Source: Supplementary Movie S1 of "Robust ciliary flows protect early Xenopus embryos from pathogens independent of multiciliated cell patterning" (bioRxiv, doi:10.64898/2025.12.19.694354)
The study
The skin of the Xenopus laevis embryo carries multiciliated cells spread among secretory cells. The authors combine infection tests on embryos, flat transparent skin explants and a computer model of fluid flow to ask how the number, spacing, alignment and activity of these cells affect surface flow and contact with bacteria.

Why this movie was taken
It is part of the basic description of the explants. A piece of ectoderm was cut from an embryo at stage 16, the mesoderm was peeled off, and the tissue was cultured flat on a coated coverslip. It is seen here 6 days after explantation. The view is a single panel, apparently transmitted bright-field light (20X objective) with no fluorescent marker; the immobile background has been subtracted digitally, so grey levels are not those of the raw image. No drug treatment is mentioned for this movie; it is probably an untreated explant. The printed clock runs from 0 to 0.6732 s over 100 frames, about 6.8 ms apart. Scale bar 50 µm.

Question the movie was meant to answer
What do the cilia on the explant surface do at this age, where are they active, and how does their activity compare between cells?

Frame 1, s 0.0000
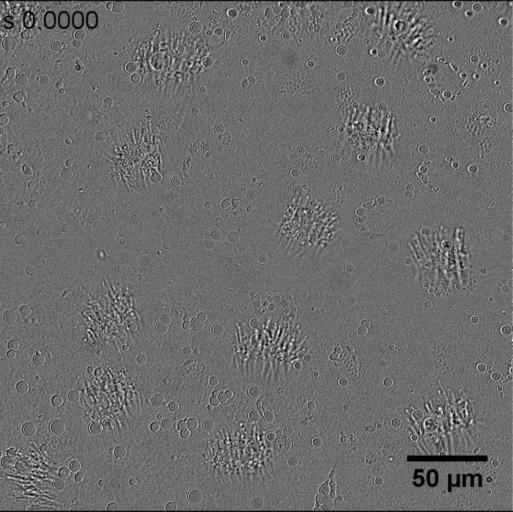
This explant is a flat sheet of embryonic skin in which multiciliated cells (MCCs) are scattered among mucus-secreting goblet cells and smaller cell types. In Xenopus skin, each MCC carries roughly a hundred or more motile cilia, bent by dynein motors that slide axonemal microtubules. A fast effective stroke and a slower recovery stroke, repeated tens of times per second, push fluid over the surface, and planar polarity aligns the basal bodies so that the cells push the same way. With images about 6.8 ms apart, the movie can resolve individual strokes and compare cells.

Six days after explantation, the tissue still holds about a dozen well-ciliated MCCs, each a dense tuft roughly 35-45 µm across, set apart by wide stretches without tufts. That spacing fits the spread-out pattern of MCCs in the embryo. Within most tufts the cilia lie along a similar axis, shared by many neighbours, while one corner cell is clearly tilted; this hints at common alignment but cannot give stroke direction. The small granular clusters between tufts are possibly vesicle-rich secretory cells, and the round bodies probably droplets or granules. Because immobile background was subtracted, the tufts' strong contrast suggests moving cilia, but a single frame cannot show beating.

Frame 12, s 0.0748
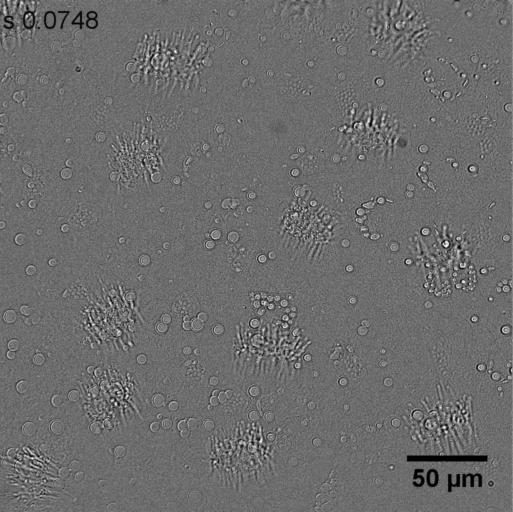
The cilia are beating, and the fluid above them is moving. In every clearly visible MCC the bent and straight segments of the cilia rearrange from one sample to the next, while the tufts stay in place and the regions between them show no comparable stroke pattern. No tuft looks silent, but 75 ms spans little more than one beat, too short to rank cells.

Two out-of-focus particles, probably suspended above the surface, report the flow best. Both drift steadily the same way, roughly along the cilia's shared axis; they cover about 49 and 43 µm in 75 ms, the faster one passing close beside an MCC, so the flow is about 0.6-0.7 mm/s. A few fainter specks elsewhere on the sheet move the same way. Such directed transport, rather than jitter, implies that the MCCs' effective strokes largely agree, resolving the direction the first note left open.

The round bodies stay put; their changing contrast across the sheet probably reflects a slight focus shift, not secretion.

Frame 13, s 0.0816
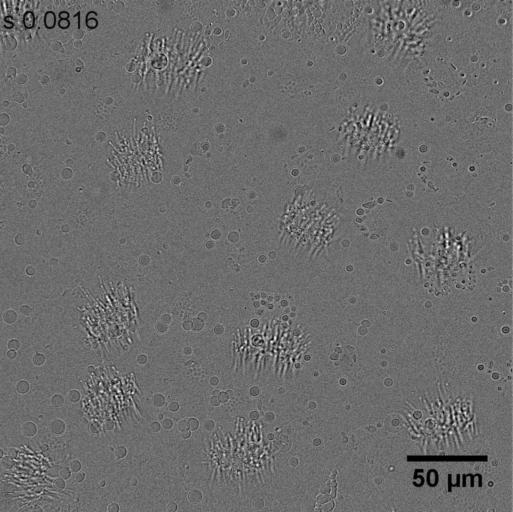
Within one 6.8 ms step, the MCCs' cilia move through part of a stroke. In tufts across the sheet, the bent and straight segments are rearranged while each cell keeps its place. The tufts begin to resemble the arrangement they had eight to ten steps earlier, so they beat roughly 15-18 times per second and this step is about a ninth of a cycle. They show different mixtures of straight and bent cilia, so they are probably not beating in lockstep, though the focus shift also alters how much of each cilium is visible.

The same two suspended particles move on in the same direction, about 4 µm in open fluid and 6-7 µm just beside an MCC. That is roughly 0.6 and 0.9-1 mm/s, perhaps because flow is faster near beating cilia, but one step is a noisy measure. Two particles sample only part of the sheet, so the earlier inference that most MCCs push the same way remains provisional.

Round bodies amid the beating cilia are not swept along, so they probably lie within or beneath the cells.

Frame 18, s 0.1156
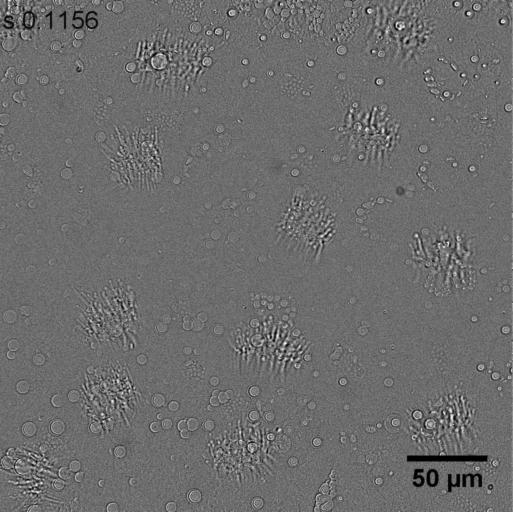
Ciliary beating is confined to the MCCs, and together they drive a steady stream. Midway through this interval the round bodies, granular clusters and beaded arc fade out, while every clear tuft and both suspended particles stay visible. Background subtraction hides whatever is still, so what remains is essentially what moves. The round bodies return in place within milliseconds, so focus vibration explains their flicker. An earlier note's "no tuft looks silent" needs care, since subtraction would also hide a motionless MCC.

The particle beside the MCC covers another 7 µm in its first step, then slows to about 4 µm per step (1 to 0.6 mm/s) as it moves away downstream. Its repeated fast step supports faster flow near beating cilia, though a height change is possible. The open-fluid particle continues the same way at roughly 0.6 mm/s. Neither shows a clear back-and-forth, probably because many cilia beating out of phase smooth their strokes into continuous flow.

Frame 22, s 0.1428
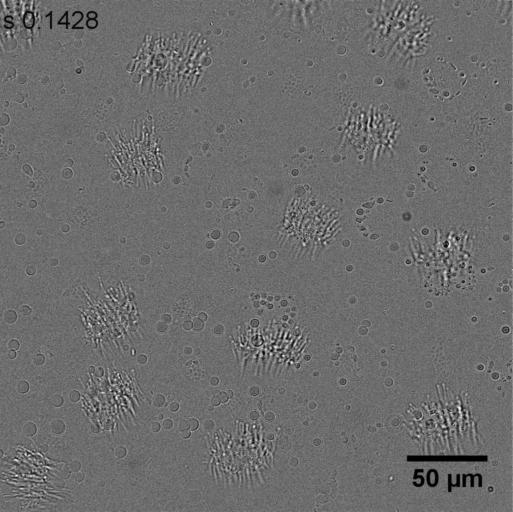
The MCCs keep the stream running, and a third suspended particle now samples it. This particle emerges beside the corner MCC and moves the same way as the other two, covering about 7 µm in one step (roughly 1 mm/s). The first tracked particle also ran this fast beside a tuft, so a second case strengthens the idea that flow is faster near beating cilia, although unequal particle heights could still explain it.

Away from the tufts, transport is slower but even. The first particle holds about 0.6 mm/s and drifts slightly sideways toward the next MCC downstream, while the open-fluid particle goes nearly straight at about 0.5-0.6 mm/s. Probably each MCC's pumping bends and speeds the stream locally, and the flow carries across the non-ciliated cells between.

The cilia rearrange at every step in all clear tufts, including the tilted corner cell, whose cilia still lie along an oblique axis. These four steps cover only about half a beat, so they show movement but cannot compare rates between cells.

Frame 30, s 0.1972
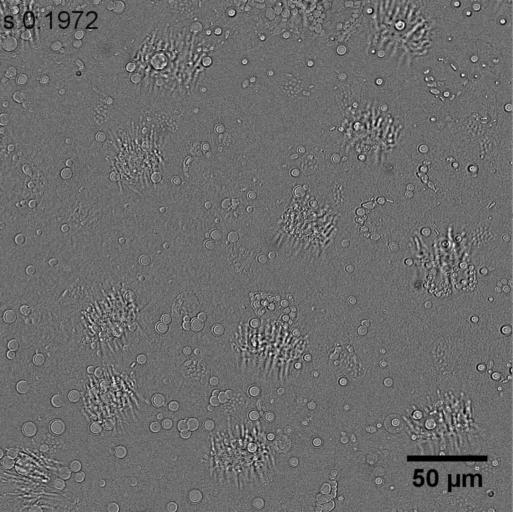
The stream speeds up where it meets an MCC, and one particle now shows this on a single path. The first tracked particle, coasting at about 0.6 mm/s between MCCs, reaches the next one downstream and runs along the flank of its tuft, covering about 7.5-8 µm in each of the last two steps (1.1-1.2 mm/s). This particle was also fast at its previous MCC and slow in between, so local pumping now explains the pattern better than fixed differences in height between particles, although the particle could still sink toward the cilia as it arrives.

The particle that emerged by the corner MCC passes its downstream neighbour too, at close to 1 mm/s.

Every clear tuft keeps beating without a visible pause. By now about three cycles have passed: each tuft best resembles its own arrangement eight or nine steps earlier, a beat of roughly 16-18 per second, whereas the round bodies flicker about twice as fast, from focus vibration. Beside the lowest MCC, a tiny particle stays in one place and rocks back and forth by a few microns, probably held there and shaken by the neighbouring cilia.

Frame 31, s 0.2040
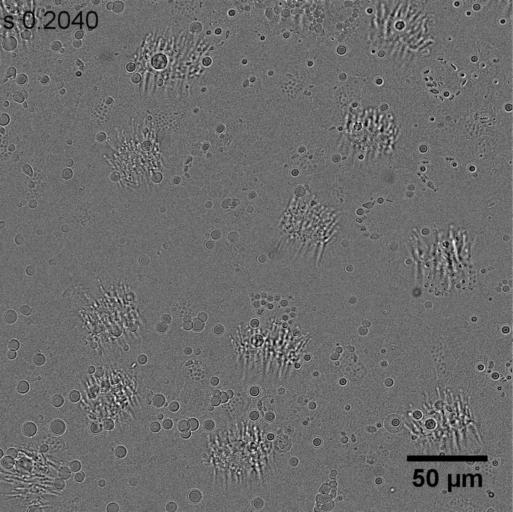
The MCCs keep beating and pushing fluid the same way, and the flow still varies along each particle's path. The first tracked particle, reaching the downstream end of the MCC's flank, covers about 5 µm in this step, roughly 0.7 mm/s. The burst above 1 mm/s in the two previous steps was therefore brief, lasting only while the particle lay beside the cilia; it now nears its coasting speed of 0.6 mm/s. The blurred spot just past the corner MCC's downstream neighbour advances about 5-6 µm (0.8-0.9 mm/s) in the same direction, confirming that it is carried by the stream and suggesting that a tuft's push persists a short way past its edge.

Cilia rearrange in all the clear tufts. The central MCC now shows longer, straighter cilia on its downstream side, perhaps more of them near the end of a stroke. However, the stationary round bodies reverse contrast across the sheet, indicating a focus shift that could also reveal more of each cilium, so stroke phase remains uncertain.

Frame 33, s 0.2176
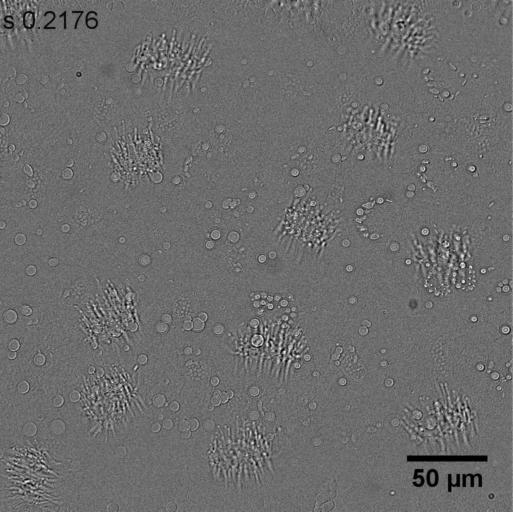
The MCCs keep the sheet-wide stream going, and the fluid slows again once it leaves a tuft. The first tracked particle clears the downstream edge of its MCC and covers about 4 µm in each of the two steps, back to roughly 0.6 mm/s. Slow, fast, slow along one path fits local pumping around each MCC, though changes in particle height remain possible.

Another diffuse spot, beside an MCC at the opposite side of the sheet, drifts the same way at about 0.5-0.6 mm/s. A further region therefore shares the flow direction, although this particle is no faster for lying near a tuft; it may ride higher or farther out to the side.

Cilia rearrange in every clear tuft while the round bodies fade and return in place. One edge MCC downstream beats with its cilia nearly crosswise to the common axis, so it probably adds little to the shared stream, but no particle tests its push.

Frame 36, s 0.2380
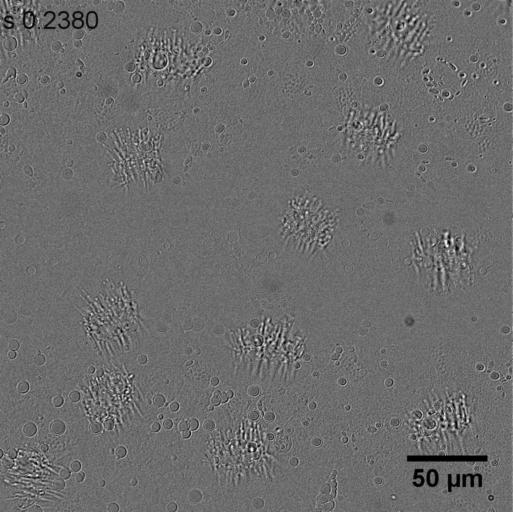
The MCCs sustain the stream across the sheet, and the fluid keeps coasting over the non-ciliated cells between them. The first tracked particle, now clear of its tuft, slips from about 4 to 3.5 µm per step (0.6 to near 0.5 mm/s), as expected if viscous drag spreads the momentum once local pumping is left behind. The open-fluid particle has come within roughly 20 µm of the next MCC at about 0.6-0.7 mm/s, little if any faster than before, so a tuft's pull probably reaches only weakly upstream.

The third particle, which emerged by the corner MCC and ran past its downstream neighbour at about 1 mm/s, now passes between the central MCC and that cell's neighbour at a little over 0.7 mm/s. It too slows as it leaves a tuft. The spot on the far side of the sheet continues at about 0.6 mm/s. These paths strengthen the case for shared stroke direction.

All clear tufts keep rearranging. The central MCC's long, parallel downstream cilia look shorter by the end, consistent with a changing stroke phase, but focus vibration fades the round bodies nearby too, so phase remains uncertain.

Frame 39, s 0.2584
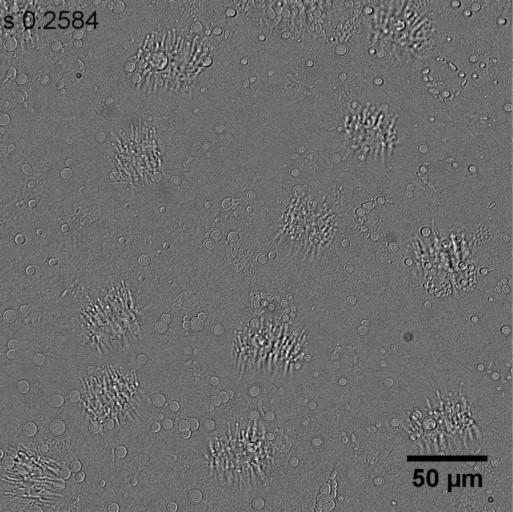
The MCCs keep a steady stream moving across the non-ciliated cells, with no detectable pulse in its speed. The first tracked particle, now between MCCs, advances an even 3 µm per step (about 0.45 mm/s), so its slowing has levelled off. Probably the combined push of many MCCs sets this background flow, with each cell adding a local boost. The third particle, near the central MCC, continues the same way at roughly 0.55-0.6 mm/s, and spots on the far side at about 0.65 mm/s. The open-fluid particle nears its next MCC at about 0.7 mm/s, at most a slight gain, then becomes hard to separate from a granular cluster at that tuft's upstream edge.

That cluster and another beside the MCC downstream of the central one fade and return in place, so they are focus flicker, probably vesicles within neighbouring cells rather than released mucus.

Cilia rearrange in all clear tufts. The crosswise edge MCC fans slightly, oblique on one side and crosswise on the other, but its cilia are about as parallel as those of other tufts, so the whole cell is turned rather than disordered.

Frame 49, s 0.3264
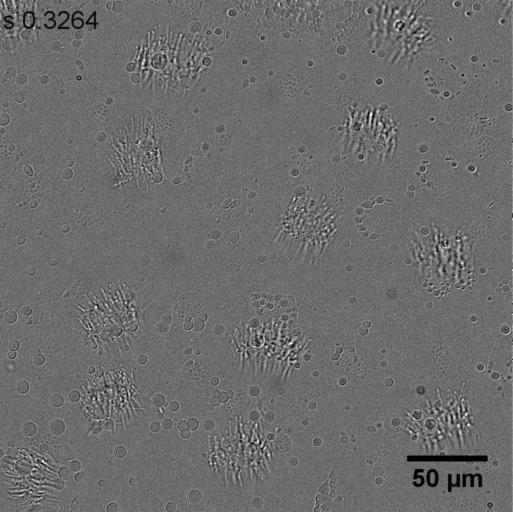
The MCCs hold the stream at a nearly constant speed across the non-ciliated gap, and its path bends near the next MCC. The first tracked particle covers about 35 µm in 68 ms (0.5 mm/s) with no clear pulses. It runs straight at first, then veers about 8 µm sideways toward the next tuft downstream. Probably that MCC draws fluid in from its flank, yet the particle gains no speed even at the tuft's edge, so the pull upstream remains weak.

The particle between the central MCC and its neighbour also averages about 0.5 mm/s, while spots on the far side move at about 0.6 mm/s. Passing a tuft at a distance therefore brings little boost, though particle height is unknown.

The open-fluid particle crosses the MCC downstream of the central one and reappears just beyond it. It averages about 0.65-0.7 mm/s on the way over and reaches roughly 0.8 mm/s at the downstream edge, then keeps most of that gain, fitting a modest local boost.

Cilia rearrange in every clear tuft, and the edge MCC keeps beating largely crosswise, without visible realignment.

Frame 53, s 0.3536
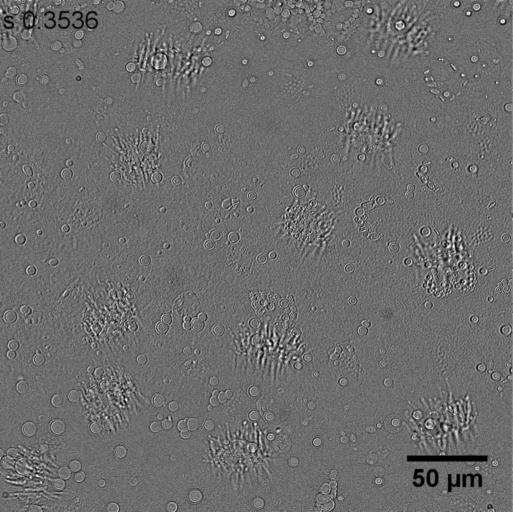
The MCCs keep pumping, and the stream now speeds up as it enters a tuft. The first tracked particle, which had coasted at about 0.5 mm/s, reaches the cilia of the next MCC downstream and covers about 5 µm in each of three steps (roughly 0.75 mm/s), until it can hardly be told apart from the cilia. This repeats the slow-fast pattern at a further MCC, and shows that the gain the previous note found missing at the tuft's edge comes within a few microns of it. Probably fluid accelerates only where cilia sweep directly through or beside it, although the particle may also be sinking toward them.

Over non-ciliated cells, the particle beyond the central MCC holds about 0.45 mm/s, and spots on the far side about 0.6 mm/s. The open-fluid particle, now past the MCC downstream of the central one, still moves at roughly 0.7 mm/s, so the boost it gained there has not yet faded.

Cilia rearrange in every clear tuft, with no visible pause. The edge MCC still beats crosswise, and in the last two frames a dark particle appears at its outer border, moving in along the cilia's own axis rather than with the main stream.

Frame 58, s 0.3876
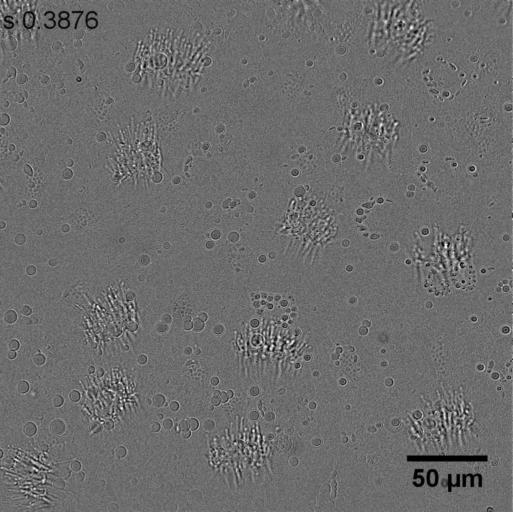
The misaligned edge MCC pumps too, but crosswise. A dark particle sweeps across its downstream-facing side along the cilia's own axis, nearly at right angles to the main stream, at steps of about 3 µm rising to 5-8 µm (0.4 to about 1 mm/s) toward the interior of the sheet. This reveals the effective-stroke direction of that cell, which shape alone could not. Just upstream of it, a second particle drifts obliquely, some 35-40° off the stream, at only 0.35 mm/s. So the cell bends the local flow rather than simply failing to contribute.

Elsewhere the stream runs on. The first tracked particle leaves its last MCC among the cilia tips at about 1.1 mm/s, then slows to 0.8 mm/s, completing another slow-fast-slow passage. Over the non-ciliated gap another particle advances about 3 µm per step with no pulse (0.4-0.45 mm/s), and the one beyond the MCC downstream of the central one moves at 0.6-0.7 mm/s toward the flank of the next tuft.

Cilia rearrange in every clear tuft, and the edge MCC's axis stays crosswise. Granules upstream of one tuft reappear in the same arrangement, so they are not being released into the flow.

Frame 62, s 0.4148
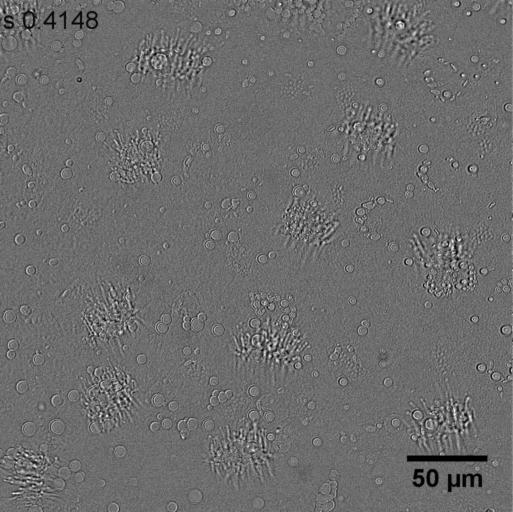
The edge MCC's crosswise push is confirmed as the particle that crossed it leaves its tuft, still moving toward the interior of the sheet at about 0.8-1 mm/s. Upstream of the same cell, another particle keeps drifting obliquely, about 33° off the main stream, at only 0.35 mm/s. The cell therefore drives a strong local current, but one that turns the shared stream instead of reinforcing it.

Away from that corner the stream stays slow and smooth over the non-ciliated cells. The diffuse particle in the gap moves another 10-11 µm in the common direction in 27 ms (about 0.4 mm/s), again without a visible pulse. It is far from any tuft, so this probably reflects the pooled push of many MCCs.

The cilia rearrange in every clear tuft at each step. Neighbouring MCCs end up in different states: some show long oblique shafts, others mostly short segments and dots, as expected if cilia point partly toward the viewer at some stages of the stroke. That fits beating out of lockstep, though the focus shift that makes the round bodies fade and return also contributes.

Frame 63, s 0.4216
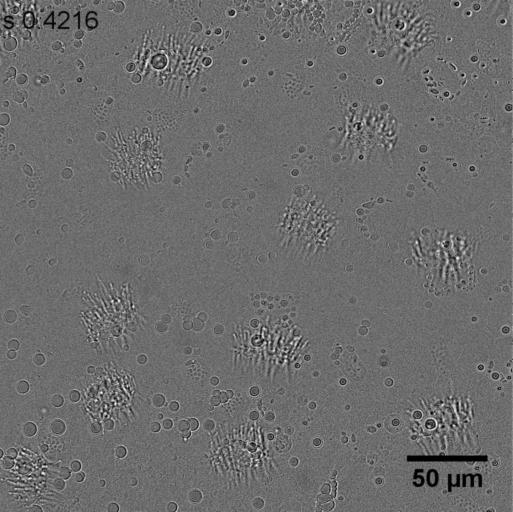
The MCCs advance through another part of their strokes and the stream keeps its pace. In one 6.8 ms step, the diffuse particle over the non-ciliated gap moves about 3-3.5 µm in the same direction (roughly 0.5 mm/s). That matches its earlier 0.4-0.45 mm/s within the error of a single step, so there is still no sign of a pulse.

Cilia rearrange in every clear tuft. The central MCC loses the oblique shafts on its downstream side and shows a straighter parallel fringe, while the MCC downstream of it keeps its long shafts, again suggesting they are out of phase. The edge MCC's cilia stay largely crosswise.

The round bodies darken in place across the sheet, marking a focus shift that also limits any reading of stroke phase. Small granular clusters become clearer between tufts at the same moment, so they are probably vesicles inside secretory cells coming into focus, not newly released mucus.

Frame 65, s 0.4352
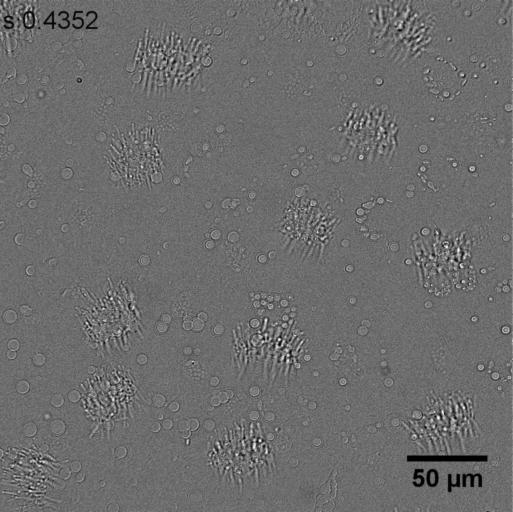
The MCCs keep beating while the background stream carries on over the non-ciliated cells. The cilia rearrange at both steps in every clear tuft. By the end, the MCC downstream of the central one shows long, nearly parallel shafts, the MCC that the first tracked particle crossed last fans obliquely along one flank, and others remain a mix of dots and short segments, again consistent with cells out of phase. The edge MCC still beats largely crosswise.

The diffuse gap particle moves about 5 µm downstream in 14 ms (roughly 0.4 mm/s), as before, although a nearby fixed body makes its single steps uncertain. On the opposite side of the sheet, one faint spot covers 3-4 µm in one step (about 0.5 mm/s). Another, upstream of the edge MCC, manages only about 0.3 mm/s and runs some 30° off the common direction, toward the interior. That path fits two pumps pulling on the same fluid, the common stream and the crosswise cell, partly out of line with each other; a lower height could also slow it.

The round bodies nearly vanish, then return in place with reversed contrast, so focus passed through them and nothing was secreted.

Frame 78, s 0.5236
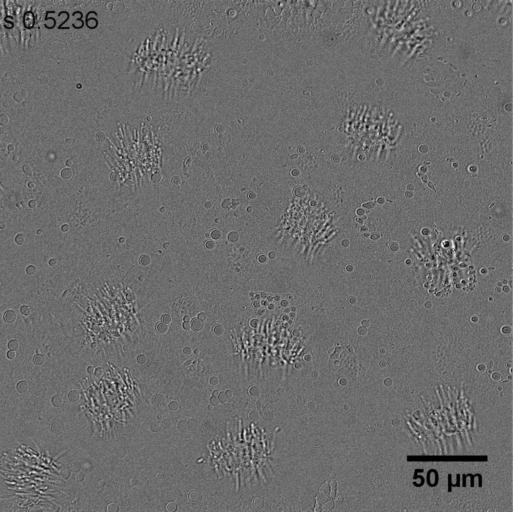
The MCCs drive local boosts on a shared stream, and two of them show it now. The gap particle, after coasting at about 0.4 mm/s, reaches the MCC that the first tracked particle crossed earlier and runs through its cilia at about 0.9 mm/s, so a second particle repeats the slow-fast pattern at the same cell. Upstream of the edge MCC, the obliquely drifting particle covers about 38 µm in 88 ms, rising from about 0.35 to 0.6-0.7 mm/s as it comes abreast of the cilia tips, still nearly 40° off the main stream.

Two small, sharper particles lag far behind. A rod-like one drifts toward the flank of the lowest MCC at about 0.16 mm/s, turning as it goes; the other, upstream, creeps only 3-4 µm along the stream (0.04 mm/s). They are probably nearer the surface, where drag slows the fluid and shear can turn an elongated particle, though brief contact with mucus or cells could also hold them back.

Cilia rearrange in every clear tuft without a visible pause, and each cell keeps its axis, crosswise in the edge MCC. The round bodies again only flicker in place.

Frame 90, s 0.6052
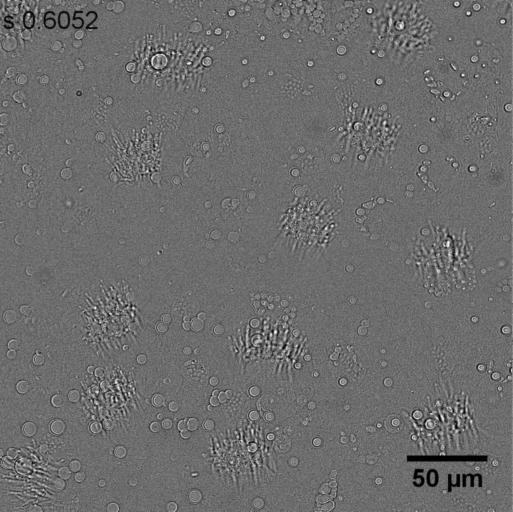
The edge MCC visibly speeds the fluid beside it. The particle that drifted obliquely toward it passes beyond its cilia tips at about 0.75 mm/s, twice its approach speed and still about 33° off the main stream, before leaving view. The gap particle likewise leaves its MCC at about 0.9 mm/s. Over non-ciliated skin the stream varies from place to place: just under 0.4 mm/s for a particle on the far side, running about 20° inward, and 0.55-0.7 mm/s for several near the opposite edge.

The contrast with slow particles persists. The small sharp one upstream creeps only 4-5 µm in the whole interval (near 0.06 mm/s). The rod-like one, deflected away from the lowest MCC's flank, slows to about 0.11 mm/s and turns until it lies across the stream, as shear near a surface would make it do. Slow flow near the cells, or weak hold by mucus, remains likely; height is still unknown.

Cilia rearrange in every clear tuft. At the end the round bodies return in place with brighter contrast, large ones within several tufts, as focus passes through droplets or vacuoles in the cells beneath the cilia, not secreted material.

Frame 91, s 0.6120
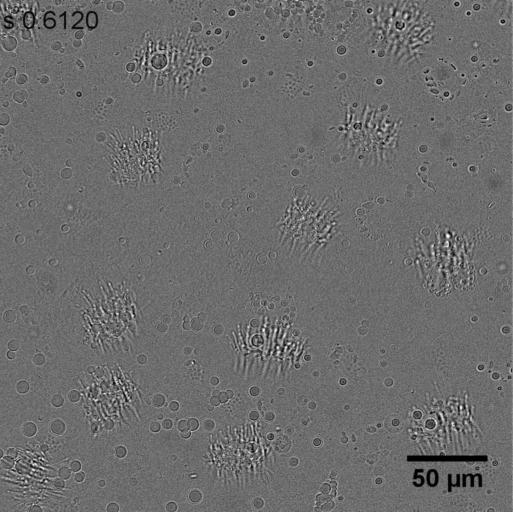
The MCCs move through another part of their strokes while the stream carries on at its background pace. In this single 6.8 ms step, the MCC downstream of the central one straightens into long, nearly parallel shafts, and the two neighbouring MCCs on its far side show more long oblique ones. The next MCC downstream still mixes a short parallel fringe with many dots. Such different states again suggest that the cells are out of phase, although a focus shift at the same moment may exaggerate the difference. The edge MCC keeps beating largely crosswise.

Over the non-ciliated cells, diffuse particles advance roughly 4 µm the same way on one side of the sheet (about 0.6 mm/s) and nearer 3 µm on the other (0.4 mm/s), imprecise over one step. The stream is therefore smooth but not equally fast everywhere, through differences in local pumping, particle height or both.

The round bodies, including the large ones within tufts, turn from bright to dark without moving. Reversal this fast and in place fits focus passing through fixed droplets or vacuoles, not secretion.

